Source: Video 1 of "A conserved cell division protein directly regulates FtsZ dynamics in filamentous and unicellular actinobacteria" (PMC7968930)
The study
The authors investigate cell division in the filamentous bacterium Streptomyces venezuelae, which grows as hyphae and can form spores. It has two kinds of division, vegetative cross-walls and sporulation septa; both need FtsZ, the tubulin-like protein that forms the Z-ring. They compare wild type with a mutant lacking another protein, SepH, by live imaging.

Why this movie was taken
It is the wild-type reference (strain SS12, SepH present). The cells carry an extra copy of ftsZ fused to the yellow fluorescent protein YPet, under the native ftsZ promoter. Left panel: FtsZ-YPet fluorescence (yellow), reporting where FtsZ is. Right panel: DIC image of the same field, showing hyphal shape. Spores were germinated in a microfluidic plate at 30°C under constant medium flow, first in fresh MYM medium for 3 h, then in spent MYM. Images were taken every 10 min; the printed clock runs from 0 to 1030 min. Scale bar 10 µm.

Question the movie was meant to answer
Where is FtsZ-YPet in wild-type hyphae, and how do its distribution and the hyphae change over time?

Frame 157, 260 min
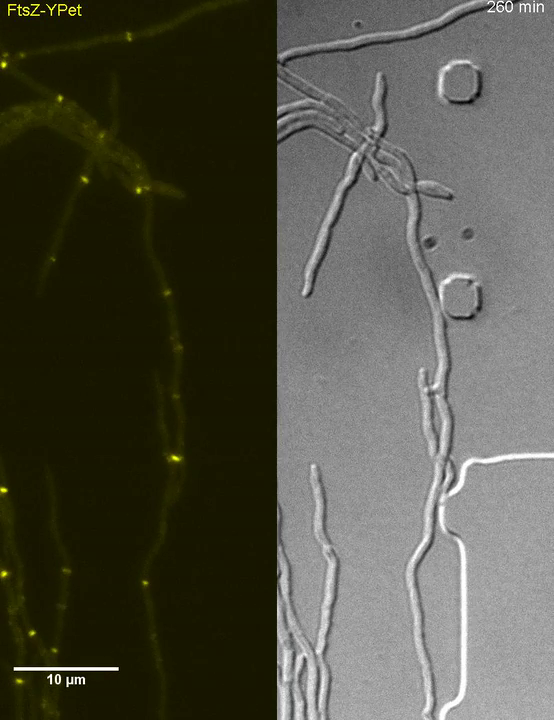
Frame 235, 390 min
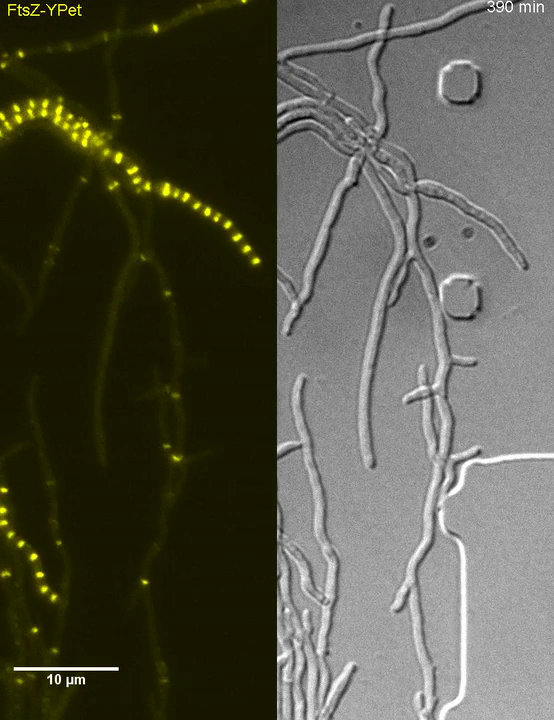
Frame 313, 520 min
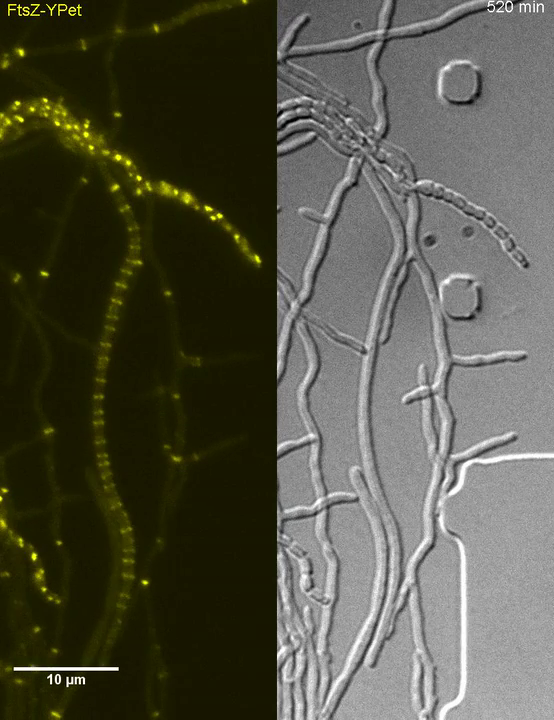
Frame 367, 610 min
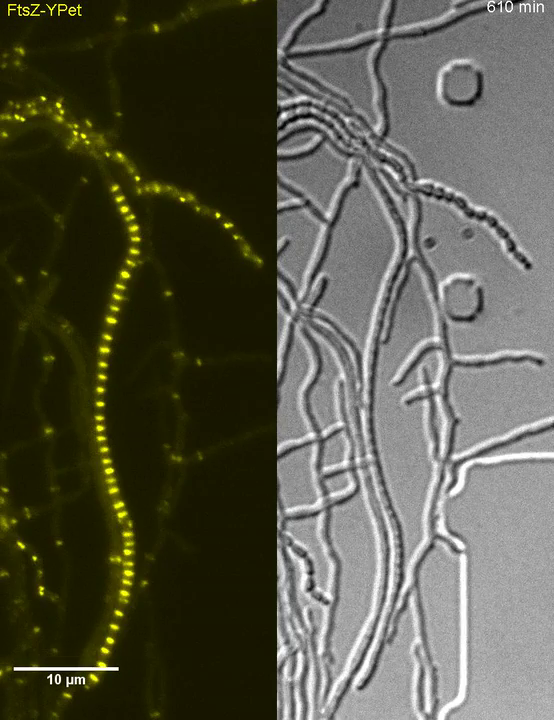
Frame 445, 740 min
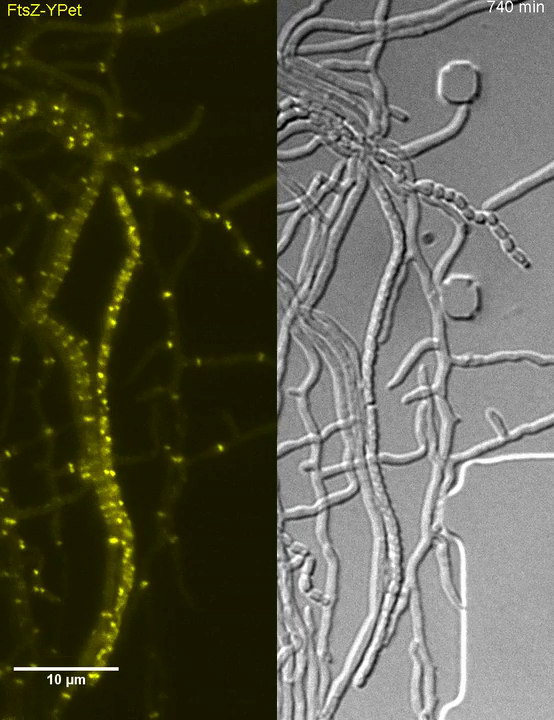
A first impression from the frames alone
An FtsZ assembly appears to travel about 5 µm toward the branch tip, then settles at a fixed site. Seen: the proximal ring of this branch stays in place from about 230 min to at least 500 min. The distal band lies about 4.5 µm beyond it at 290-320 min. It is then progressively farther out at 350, 380, 410 and 440 min, and reaches a stable site by about 470-500 min. A focus is still at that site at 610-670 min. By eye the shift is about 5 µm in roughly 180 min. While moving, the assembly often looks broad or double (350, 390, 440 min); once settled it is more compact. A ring in the branch above the crossing shifts about 1 µm tipward between 320 and 440 min and then holds. The 0-20 min spot that re-formed as a ring nearer the tip at the bend may be the same behaviour. Established: Streptomyces hyphae elongate at tips, and the fixed proximal ring argues against a stage shift or sliding of the whole branch. Inference: an unanchored Z-assembly may treadmill or re-form along the hypha, perhaps with a tipward bias, until it is captured at a cross-wall site. A relay of separate short-lived rings would look the same at 10 min sampling. The notes describe transient clusters but not directed displacement.

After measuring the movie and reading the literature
Some young division rings shift tipward before anchoring
In one movie of a thread-like bacterium, 5 of 23 long-lived division-protein (FtsZ) bands moved at least 1 µm, and up to about 5 µm, toward the growing tip by creeping or hopping before they stopped at one place, while most others formed where they stayed.

In Streptomyces, cross-walls divide growing hyphae at irregular intervals, each beginning as a ring of FtsZ. The first reader thought one such ring travelled along a side branch before settling. The movement is real; its general direction and its cause are not established.

I straightened the branch and plotted all 10 min time points. The basal ring sits at about 2.6 µm throughout. The distal band appears at 7.26 µm at 270 min, creeps to 8.08 by 370 min, is at 9.71 at 380, about 11 at 400-440, and 12.45 from 480 min to beyond 700. It then brightens. Wall texture moves at most about 0.2 µm where it can be matched, and device posts drift about 0.1 µm, so the hypha is not sliding or stretching.

The path is a hybrid: drift within segments, hops of 0.9-1.6 µm between them, with two bands present at 370, 390 and 440 min. One ring walking 5 µm is therefore not shown; a relay contributes. The cleanest glide is the upward-branch ring: 1.0 µm in about 110 min, single, against a fixed wall.

How common is it? By eye, 5 of 23 long bright tracks in 3 of 5 hyphae shifted at least 1 µm tipward and then stayed. Wall immobility was shown for three of the five. Automatic tracks give 11 of 23 tipward by more than 0.2 µm, 3 baseward, 9 neither (p = 0.07). Most rings formed near where they stayed. In the sepH mutant, 11 of 19 were tipward and 6 baseward (p = 0.058), with some unreliable tracks, so I draw no firm conclusion about SepH. No second wild-type movie of vegetative hyphae was available.

The mechanism is untested. Chromosomes follow the growing tip, and a permissive gap carried with them could explain drift, hops and a speed below that of the tip. Directed treadmilling or undirected wandering remain possible. Faster imaging with DNA and SepX markers would be needed.

The source-paper passages I read treat ring kinetics in sporulating hyphae. Its Fig 2-figsupp 1A contains a similar slanted wild-type trace that is not discussed; Fig 2 does not show one. The nearest published result is the SepX paper: without SepX, vegetative rings keep migrating. Mobile FtsZ spots that become rings are known in S. coelicolor. What is left as new is the wild-type tipward shift followed by arrest, in a minority of rings. One likely earlier paper could not be opened. I call it a new case of a known kind.

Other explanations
1. Relay of separate stationary bands: about 25% as sole explanation. For: hops with both bands present at 370, 390, 440 min and a pair at 460-480 min in lower-left. Against: drift within segments and the smooth 1 µm glide of the upward-branch ring. It certainly contributes to the 5 µm path.
2. Random wandering that happens to run tipward: 25%. For: p = 0.07 and 0.058; baseward tracks in WT of -0.65, -0.41 and -0.38 µm and weak ones to -0.87; cases picked after looking. Against: no clear WT band moved 1 µm baseward, 5 moved tipward.
3. Sliding of wall, intercalary growth, stage drift: <3% for branch B and the upward branch; less well excluded in the two lower-left cases without wall control, though older rings in that hypha stay fixed.
4. Overlapping hypha: <5% for branch B (clean in DIC to about 600 min). Likely enough for the 10.4 to 12.4 µm upward-branch track, at a crossing, so it is not counted among the five.
5. Artefact of the extra FtsZ-YPet copy: cannot be excluded.

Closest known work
Nearest: PMC8748795 (Bush 2022, SepX; opened in passages). In ΔsepX and ΔsepXΔdynB S. venezuelae, FtsZ-ring-like structures 'sporadically assembled and continued to migrate in growing hyphae'. Same: migrating vegetative FtsZ rings, same organism and reporter. Left as new: in wild type, tipward movement followed by arrest, with positions, speed and hop sizes. Its movies were not seen.
PMC4990651 (Yagüe 2016; opened): S. coelicolor transitory FtsZ spots that 'move rapidly inside the mycelium' and ultimately form stable Z-rings. So mobile-then-fixed is already known in WT of a related species; no direction given in the passages, 45 min sampling.
PMC5157956 (Kois-Ostrowska 2016; opened): chromosomes follow the extending tip, correlation falling with distance; possible carrier only.
PMC11481543 and PMC2625393, opened in passages: nothing on directed movement.
PMC2576688 (Jyothikumar 2008): not available; prior description there is not excluded.

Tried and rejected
First DIC kymograph was misplaced by about 10 px because the panels are offset; redone. Failed scripts: checks. The first pooled count in Video 1 (21 tipward, 4 baseward of 45, p = 0.0005) mixed noise tracks and several segments of one band; replaced by long bright tracks, which weakened the bias to p = 0.07. The track criterion itself was chosen after seeing the first result. Against my reading: 12 of 23 WT tracks are not tipward by >0.2 µm; most main-hypha rings form within 0.5 µm of their final site; +2.01 µm (upward branch) is at a crossing and +0.82 µm (main, 44.4 µm) may start on noise. Jumps break tracks (understating movers); early noise foci are spliced to others (overstating), notably ΔsepH d1 (-2.19, +2.36) and d2 (+2.36), which I do not trust, so the ΔsepH test is weak. Some ΔsepH tracks may be early ladder rings. A weak main-hypha band moved 33.9 to 35.3 µm and faded without anchoring: not counted. Lower-left tip readings after 360 min ran off the path and were dropped. Travel of the 0-20 min bend spot: not supported.

